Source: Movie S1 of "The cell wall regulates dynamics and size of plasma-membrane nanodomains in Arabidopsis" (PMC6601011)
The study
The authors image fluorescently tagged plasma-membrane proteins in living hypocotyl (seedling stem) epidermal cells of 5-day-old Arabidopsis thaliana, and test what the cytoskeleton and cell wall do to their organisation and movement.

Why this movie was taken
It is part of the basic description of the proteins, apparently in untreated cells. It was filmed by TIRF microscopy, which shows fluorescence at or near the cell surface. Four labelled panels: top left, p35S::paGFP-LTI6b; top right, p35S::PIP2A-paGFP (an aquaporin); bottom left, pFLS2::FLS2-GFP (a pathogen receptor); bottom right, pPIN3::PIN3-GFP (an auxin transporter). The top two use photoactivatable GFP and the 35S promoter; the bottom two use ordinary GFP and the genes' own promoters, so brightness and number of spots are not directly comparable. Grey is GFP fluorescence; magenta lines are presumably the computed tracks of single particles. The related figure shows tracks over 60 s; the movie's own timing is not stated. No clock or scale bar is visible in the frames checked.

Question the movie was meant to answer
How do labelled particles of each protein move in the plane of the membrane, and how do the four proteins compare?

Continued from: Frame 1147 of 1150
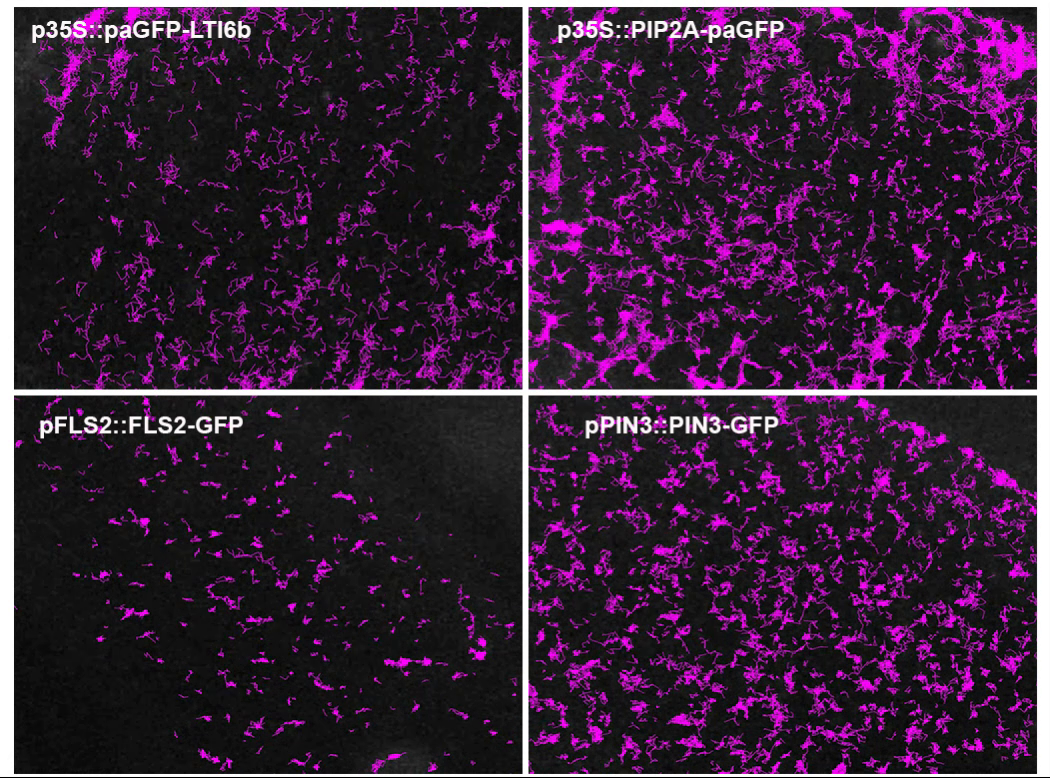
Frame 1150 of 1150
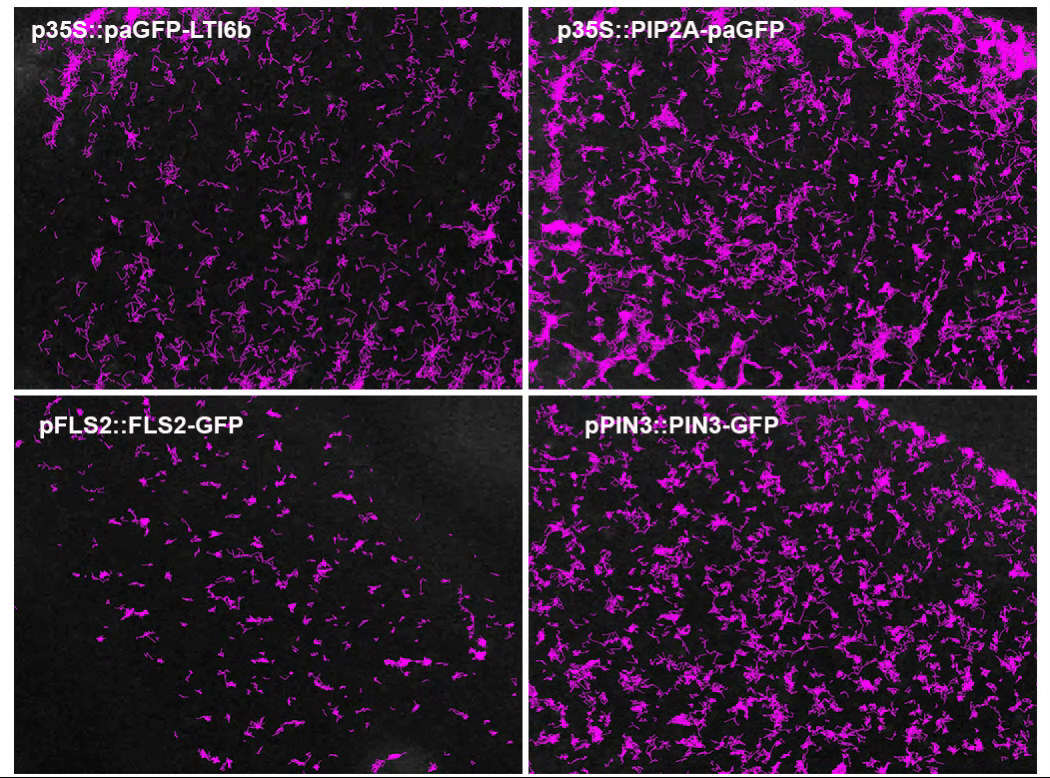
None of the four proteins visibly changes its behaviour over these last three frames, and the track patterns are essentially the same, so the comparison stands as already described. A faint LTI6b spot does become visible mid-surface, away from the spot seen just before. It may be a newly activated paGFP molecule, which would mean this pool is still being sampled, but a spot this dim could also be blinking or noise.

Open paths and knots partly reflect how long each particle was followed: a briefly visible LTI6b molecule has little time to retrace its ground, whereas a longer-lived FLS2 punctum can build a dense knot. The firmest evidence is therefore the early comparison over equal times, in which LTI6b tracks spread faster than FLS2 tracks, assuming the panels share similar magnification and frame interval.

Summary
The plasma membrane is a fluid sheet pressed by turgor against the wall and underlain by cortical cytoskeleton, so its proteins can differ in how freely they diffuse. At frame 1, PIN3 forms dense puncta and FLS2 a finer mottle, while LTI6b and PIP2A show sparse spots, probably because few paGFP molecules are activated. By frames 145–289, LTI6b particles leave open, quickly spreading paths, FLS2 particles mostly retrace small patches, PIP2A does both, and PIN3 leaves crowded knots and some longer paths. Between about frames 460 and 615, two FLS2 tracks lengthen, but each follows a broad, blurred spot that is probably a body beneath the membrane. From about frame 640, LTI6b tracks accumulate about twice as fast, probably because more molecules are activated or come into view. Around frames 829–871, PIP2A leaves one long, nearly straight track. Over the second half FLS2 adds almost nothing and PIN3 adds tracks slowly, probably because their GFP has bleached; this is a labelling difference, not immobilisation. Real times are unknown, because the movie has no clock.

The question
Partly answered. LTI6b appears to move most freely, FLS2 appears most locally held, and PIP2A combines confined and extended movement; PIN3 forms many compact knots and early on spreads about as fast as PIP2A, but crowding leaves its rank uncertain. Frames 1–289 are the best evidence, because all four panels are then gaining tracks: over the first ten frames of growth, LTI6b tracks spread about 40% further than FLS2 tracks. Photobleaching work agrees that LTI6b is mostly mobile and FLS2 mostly not (PMC3865442). The limits are false links in crowded areas, different labels and promoters, unequal track lengths, one cell surface per protein, and no scale or timing. The same FLS2 cell appears to be shown as the 1 h mock control in Movies S2 and S5, so it is probably mock-treated rather than untouched. The movie cannot give diffusion rates, nor show whether wall or cytoskeleton causes the differences.

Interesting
1. Elongated FLS2 knots share a direction, much more than the tracks of the other three proteins, and without a common shift that would suggest drift. Wall or cortical fibres might bias receptor movement. Low to moderate confidence, since this is one cell; an actin-depolymerised cell in Movie S2 shows similar alignment, which argues against a need for intact actin, but tracks of every protein look somewhat aligned in that movie. Test: measure track angles against labelled cellulose and microtubules, in cells lying at different angles, before and after disrupting each.

2. Broad FLS2 spots, about twice as wide as ordinary puncta, travel several knot-widths (frames 460–615) and produce the only long FLS2 tracks. They could be endosomes or secretory vesicles near the membrane, or autofluorescent organelles. Moderate confidence that they are not ordinary membrane puncta, low confidence in their identity. Test: co-image endosome and Golgi markers and untagged plants, and ask whether the movement needs actin.

3. PIP2A's straight track at the lower right (frames 829–871, then doubled by a parallel line) could record vesicle transport beneath the membrane, or movement along a cortical strand, rather than diffusion. PIP2A tracks also form a net-like pattern around nearly empty gaps near the lower edge, already visible by frame 577, so some tracked aquaporin could lie in cortical endoplasmic reticulum, or the gaps could be membrane outside the TIRF field. Low to moderate confidence, since neighbouring particles may be linked. Test: analyse single tracks for directed motion, co-image endoplasmic reticulum, actin and microtubules, and use native-promoter PIP2A.

